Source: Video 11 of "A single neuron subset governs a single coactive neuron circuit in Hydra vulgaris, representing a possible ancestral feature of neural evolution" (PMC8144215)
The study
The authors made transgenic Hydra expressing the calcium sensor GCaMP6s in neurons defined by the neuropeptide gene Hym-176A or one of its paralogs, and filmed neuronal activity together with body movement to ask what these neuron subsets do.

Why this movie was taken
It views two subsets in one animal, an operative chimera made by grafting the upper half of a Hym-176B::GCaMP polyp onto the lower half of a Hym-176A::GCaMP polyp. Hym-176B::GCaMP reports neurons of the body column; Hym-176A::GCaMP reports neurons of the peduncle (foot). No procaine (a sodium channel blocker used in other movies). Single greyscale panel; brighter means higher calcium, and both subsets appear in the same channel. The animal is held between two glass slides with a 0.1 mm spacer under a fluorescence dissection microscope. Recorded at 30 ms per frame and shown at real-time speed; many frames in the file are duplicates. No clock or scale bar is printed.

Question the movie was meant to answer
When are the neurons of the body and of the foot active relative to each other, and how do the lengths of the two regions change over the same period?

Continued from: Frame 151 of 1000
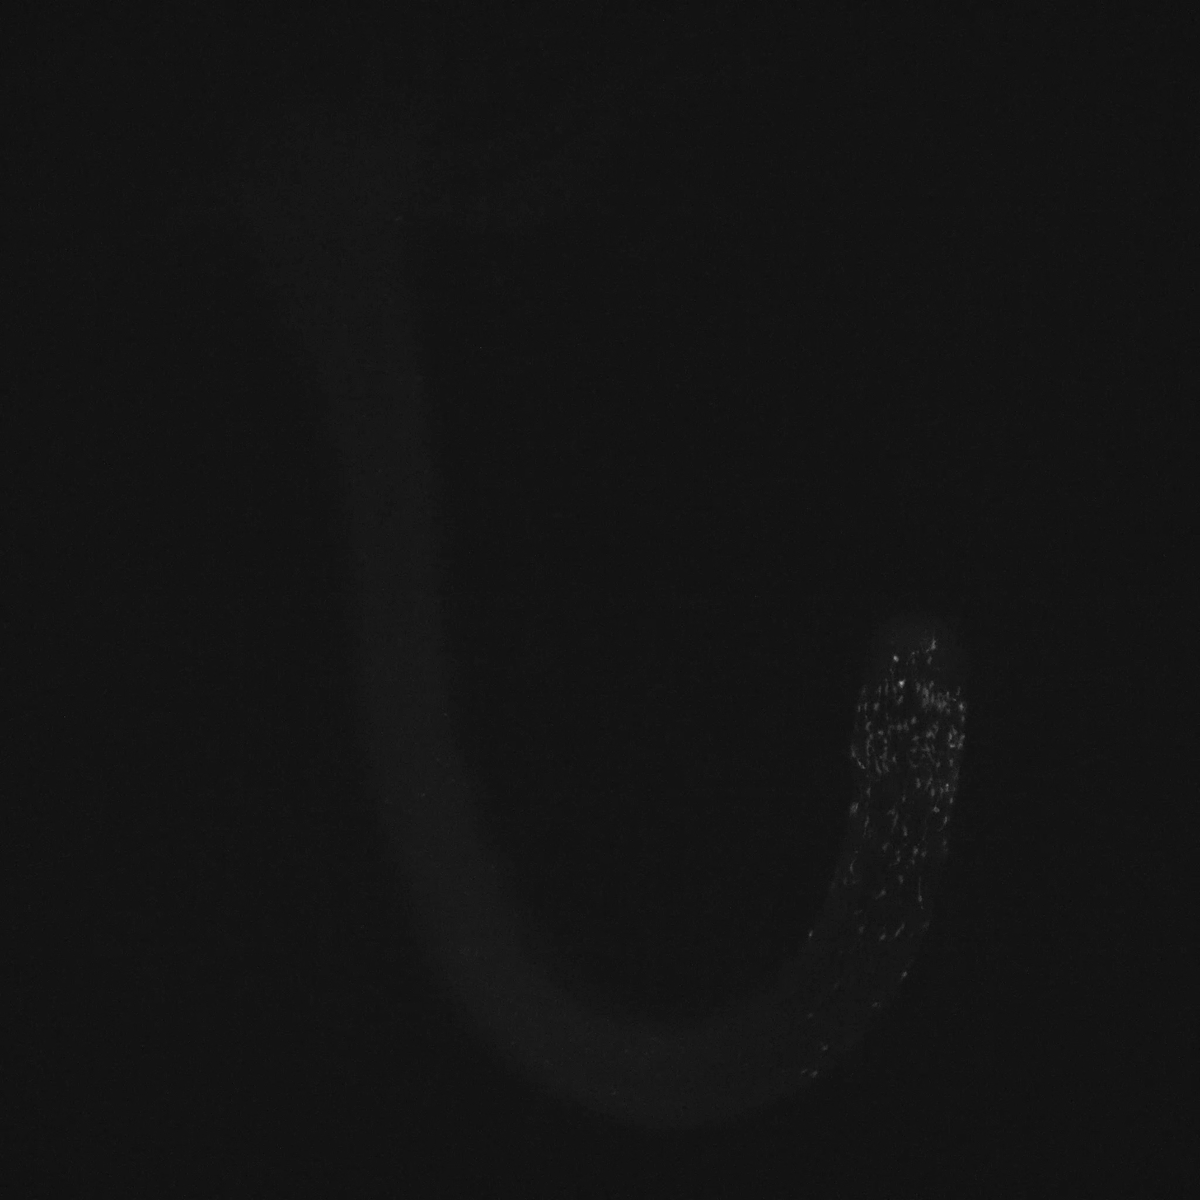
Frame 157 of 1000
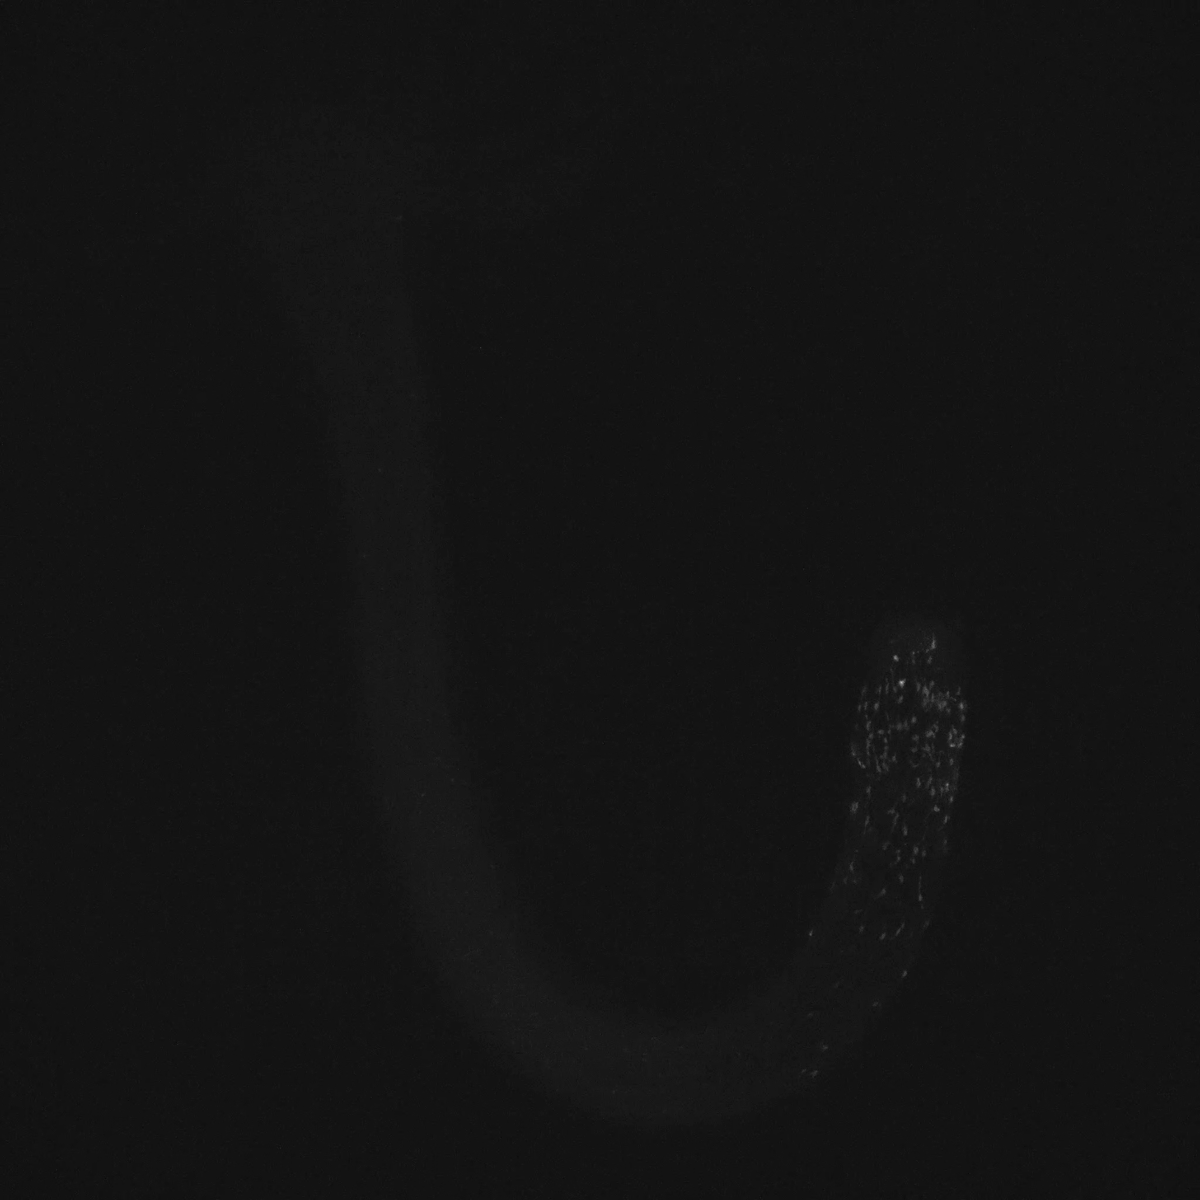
Both halves of the chimera stay quiet over this further 0.18 s or so. The peduncle neurons keep the same positions, spacing and relative brightness, and the body neurons show no rise in common, so neither subset began a synchronous calcium event. A few barely visible points along the column come and go singly between neighbouring frames, which is compression flicker and not firing by body neurons.

The column and peduncle hold their lengths and bend, so the longitudinal muscle has not begun to contract. The polyp also stays where it settled after its earlier shift, and no delayed calcium rise or shortening has followed so far. That adds a little support to the view that the shift was passive and did not excite either subset, though a slower response could still come. The order of body and foot activity remains untested.

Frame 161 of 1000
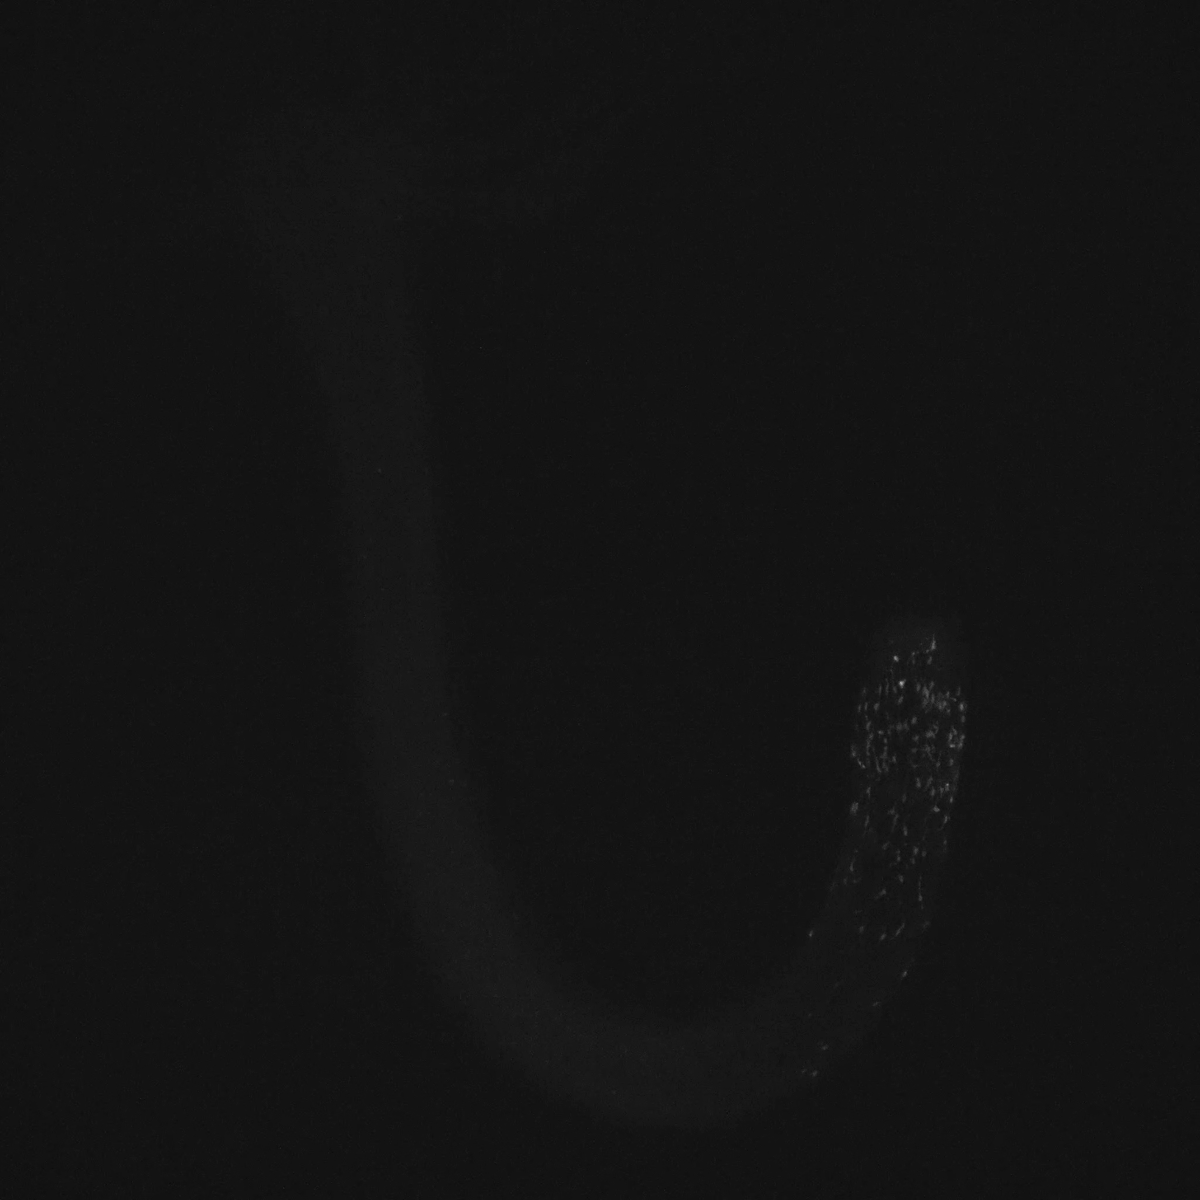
Neither neuron subset visibly changed its activity over these 120 ms or so, and no muscle response began. The individual peduncle neurons hold their positions, spacing and relative brightness from the basal disc to the sparse cells at the body boundary, so there is neither a shared calcium rise nor any crowding from peduncle shortening. The few dim points in the body column change singly and by no more than compression flicker, and the column keeps its length and bend.

GCaMP6s usually brightens within a few hundred milliseconds of a burst, so a strong synchronous discharge in the body neurons since the polyp settled should be showing by now if their reporter is bright enough. Its absence suggests that the subset is truly between bursts, although sparse single spikes could go undetected in such dim cells.

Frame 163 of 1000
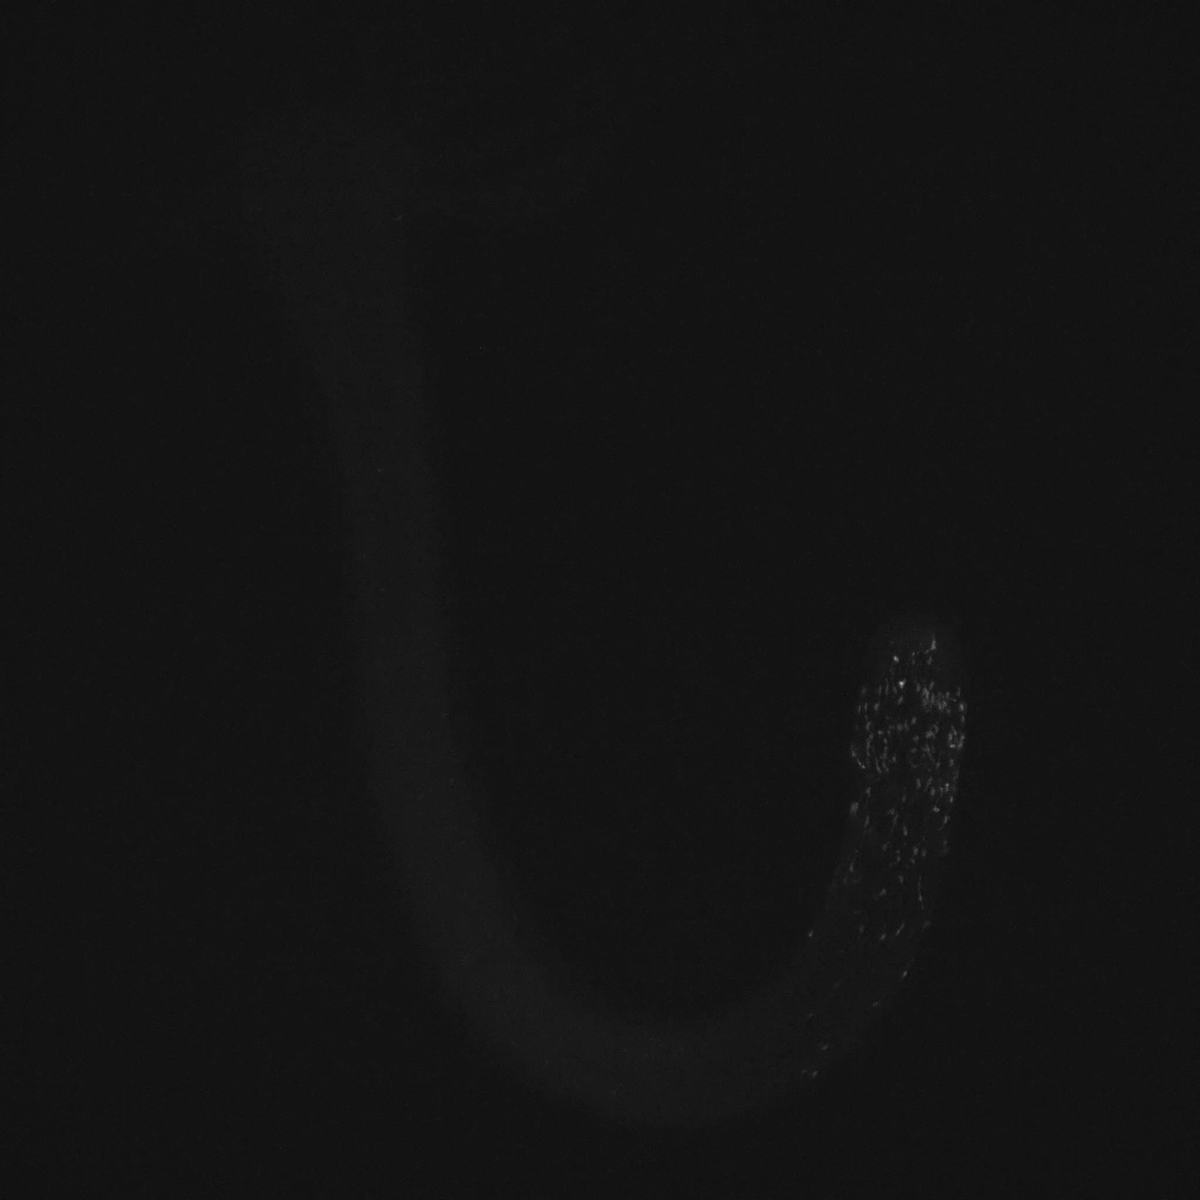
Neither neuron subset began a detectable calcium event over these 60 ms or so, and neither region shortened. The Hym-176A peduncle neurons, from the basal disc to the scattered cells at the body boundary, keep the same positions, spacing and relative brightness. A few dim points along the body column look slightly clearer, but they remain isolated and no brighter than earlier flicker, so they are not evidence of a Hym-176B burst.

The column also keeps its length and bend, so the longitudinal muscle shows no sign of contracting. So short an interval could miss the start of a slow GCaMP6s rise, and it adds little beyond extending the quiet baseline. The relative timing of body and foot activity is still unresolved.

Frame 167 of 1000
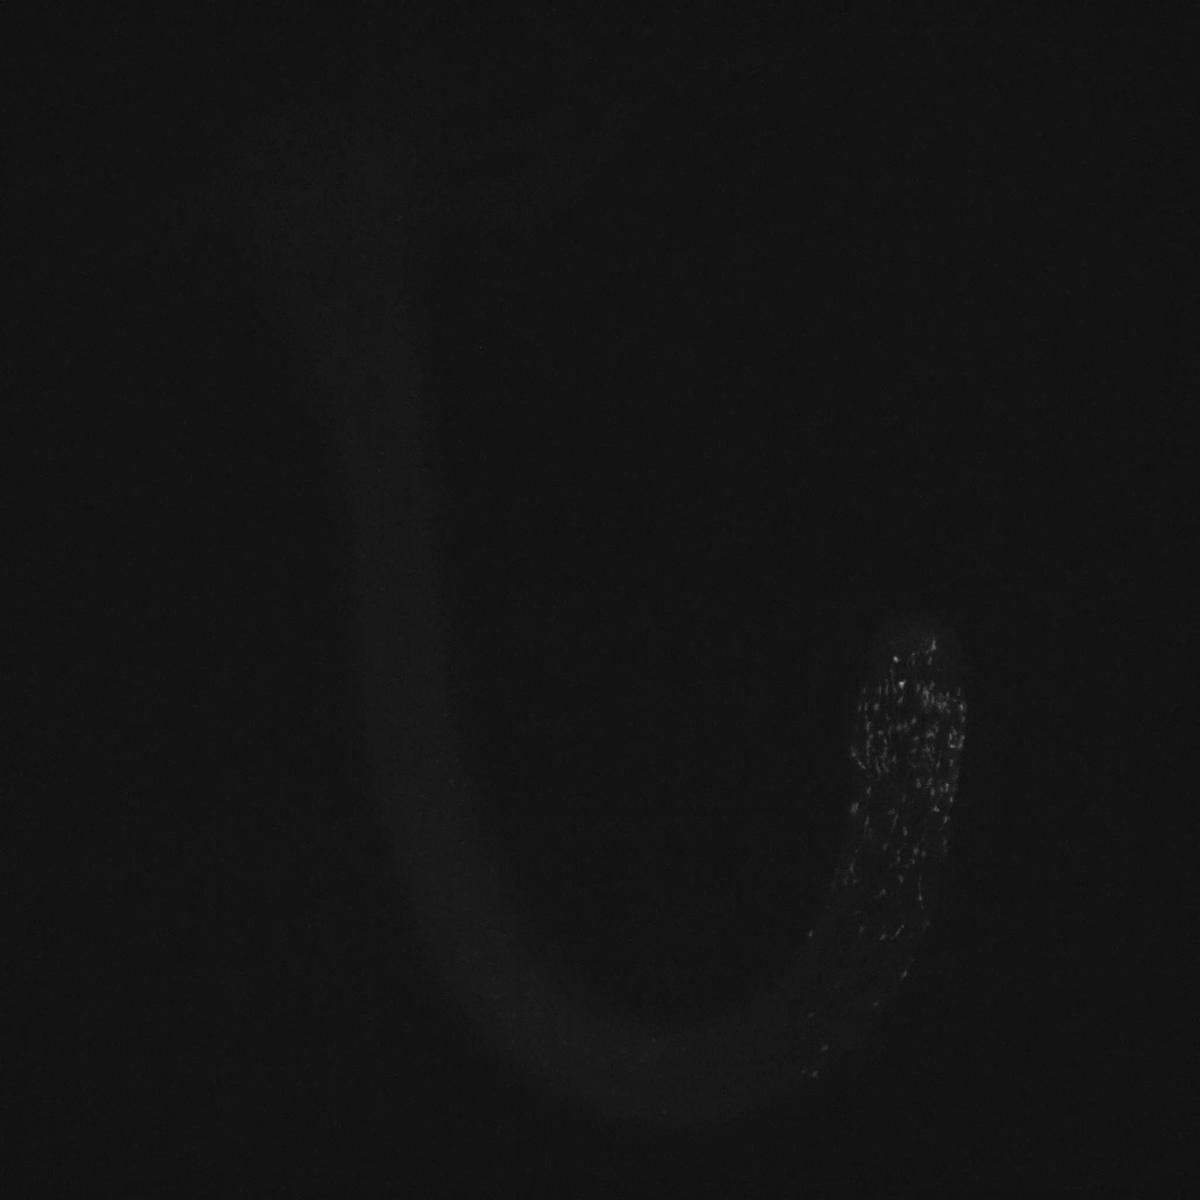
Both halves of the chimera remain between detectable calcium events over these 120 ms or so, and neither region shortens. The Hym-176A neurons hold their spacing and relative brightness from the basal disc to the last scattered cells at the body boundary, so the peduncle ectoderm is not pulling them together. Along the bend of the body column, a few dim points are slightly clearer and others fainter. They change one at a time, within the flicker between neighbouring frames, whereas a Hym-176B burst should raise many cells together.

The head, column and basal disc also keep their positions, so the longitudinal muscle is still not visibly contracting. The unchanged peduncle signal again fits a high resting level better than a decaying response, but it cannot exclude steady low-rate firing. This interval gives no new evidence on which subset becomes active first.

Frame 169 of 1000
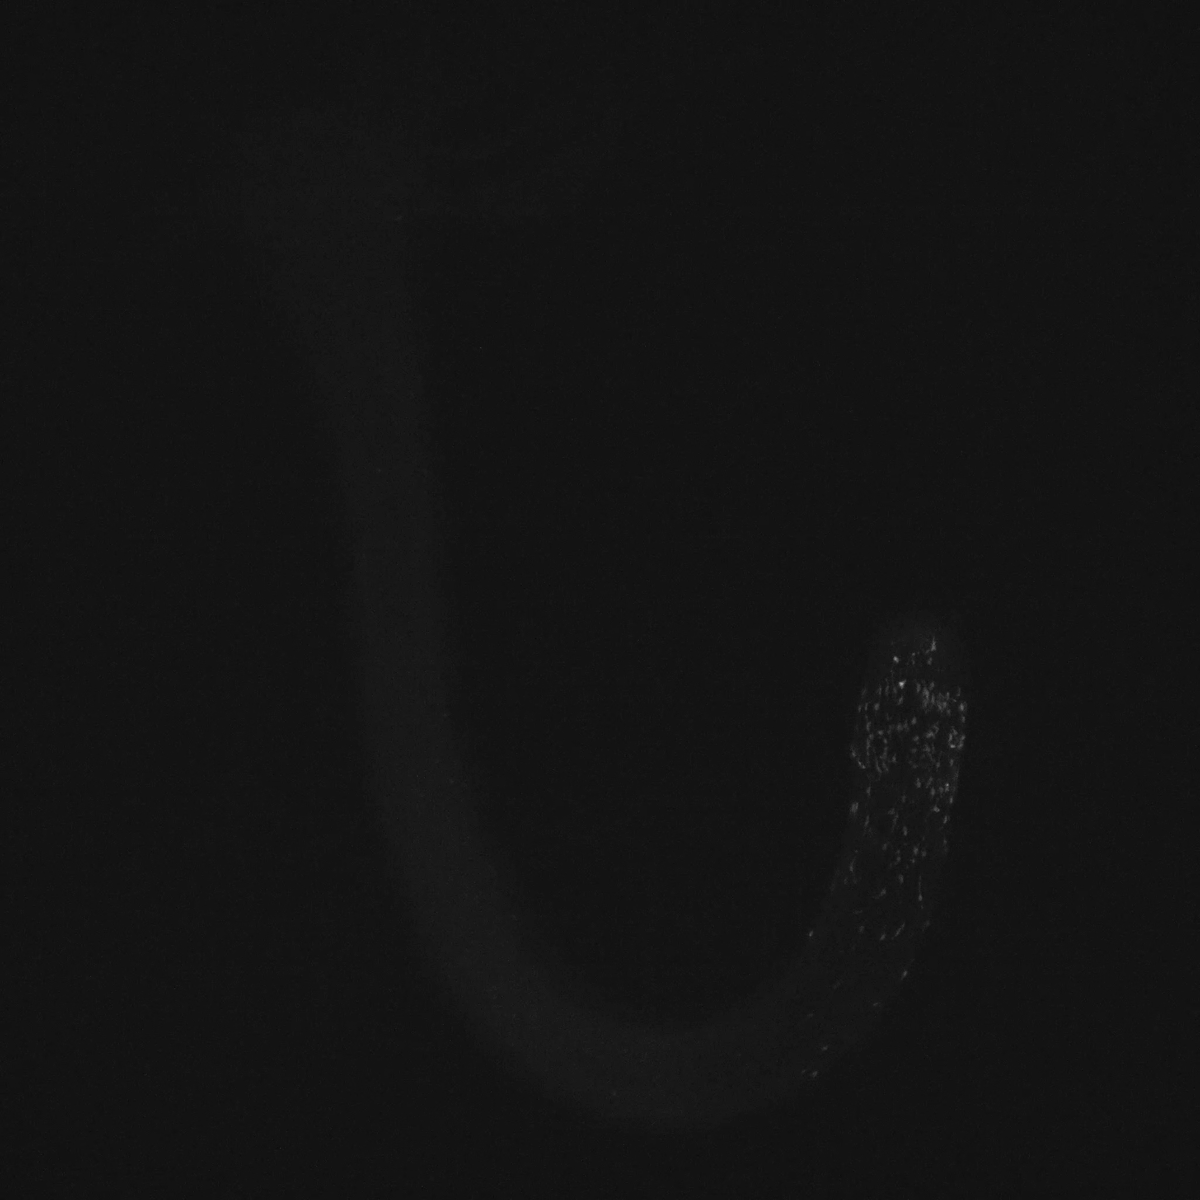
Neither neuron subset began a detectable calcium event over these 60 ms or so, and neither region changed length. The Hym-176A neurons keep their spacing and relative brightness from the basal disc to the body boundary, so the peduncle muscle is not drawing them together. The body column holds its bend and width, and its few dim points differ singly from one frame to the next without brightening together as a Hym-176B burst would make them do.

The faint outline of the head and tentacles looks slightly different, but it lies so close to background that this cannot be read as tentacle movement. The chimera therefore stays in its relaxed, extended state. A GCaMP6s rise that had only just begun could still be hidden in so short an interval, and the order of body and foot activity remains open.

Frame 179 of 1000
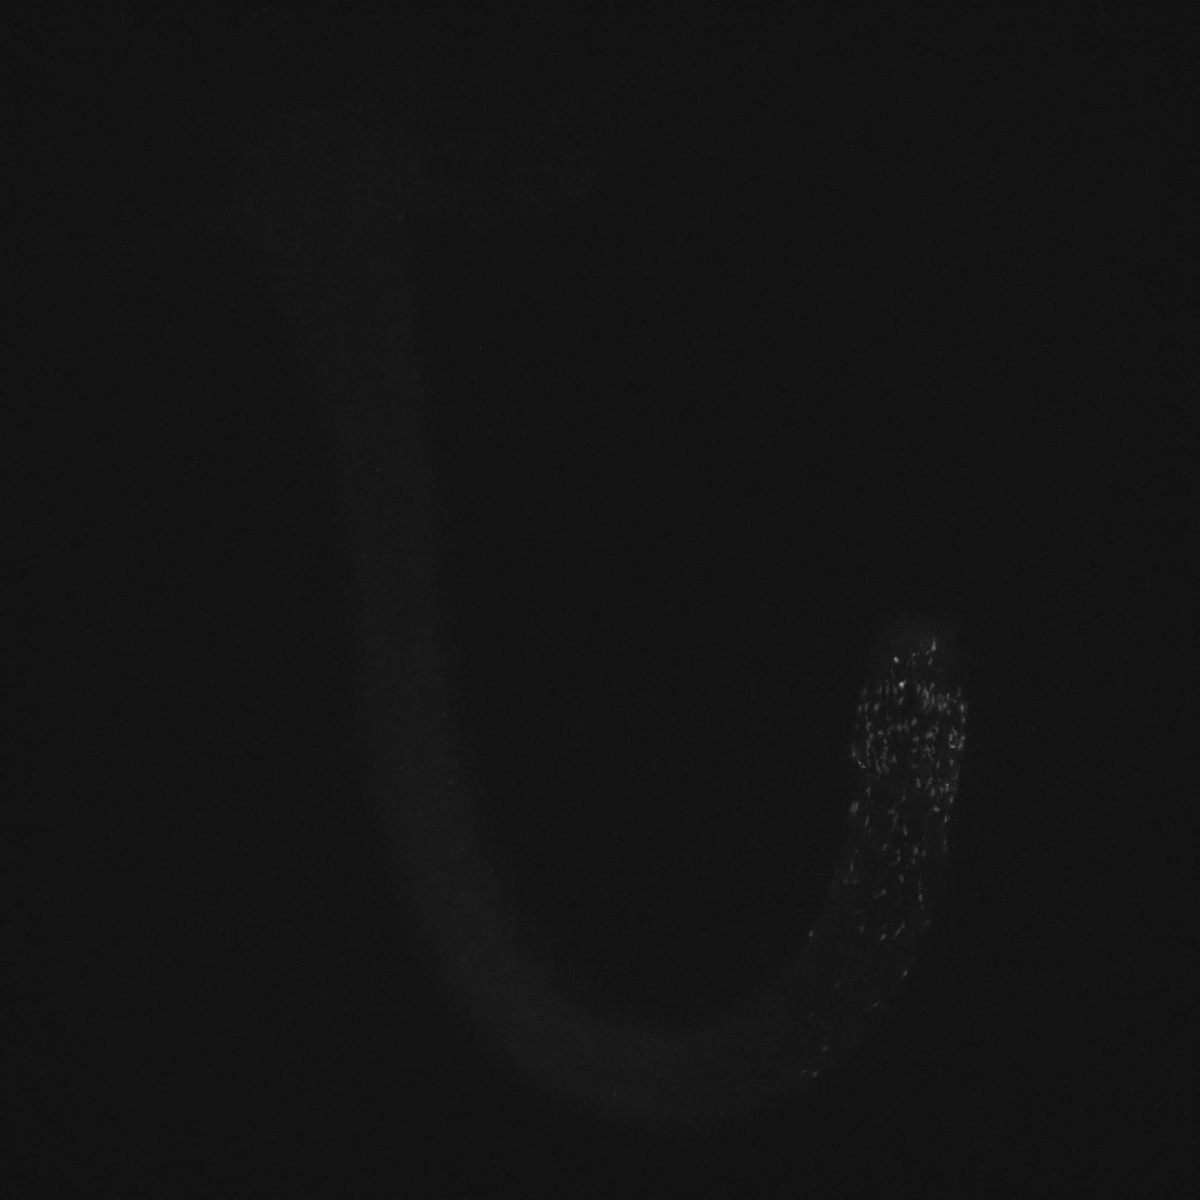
Both neuron subsets remain between detectable calcium events, and neither region shortens over these 0.3 s or so. The Hym-176A neurons keep their spacing and relative brightness from the basal disc to the scattered cells at the body boundary, while the column holds its bend and width without any shared brightening of Hym-176B neurons. Faint changes in the column and head outline are no larger than compression flicker.

Up to about 0.8 s has now passed since the polyp came to rest, long enough for GCaMP6s to report a strong burst triggered by that shift, so a prompt response in either subset looks increasingly unlikely. In other work, Hydra's contraction bursts are separated by quiet periods far longer than the few seconds covered here, so this silence is probably an ordinary interval between bursts and does not mean that the graft has impaired the nerve net.

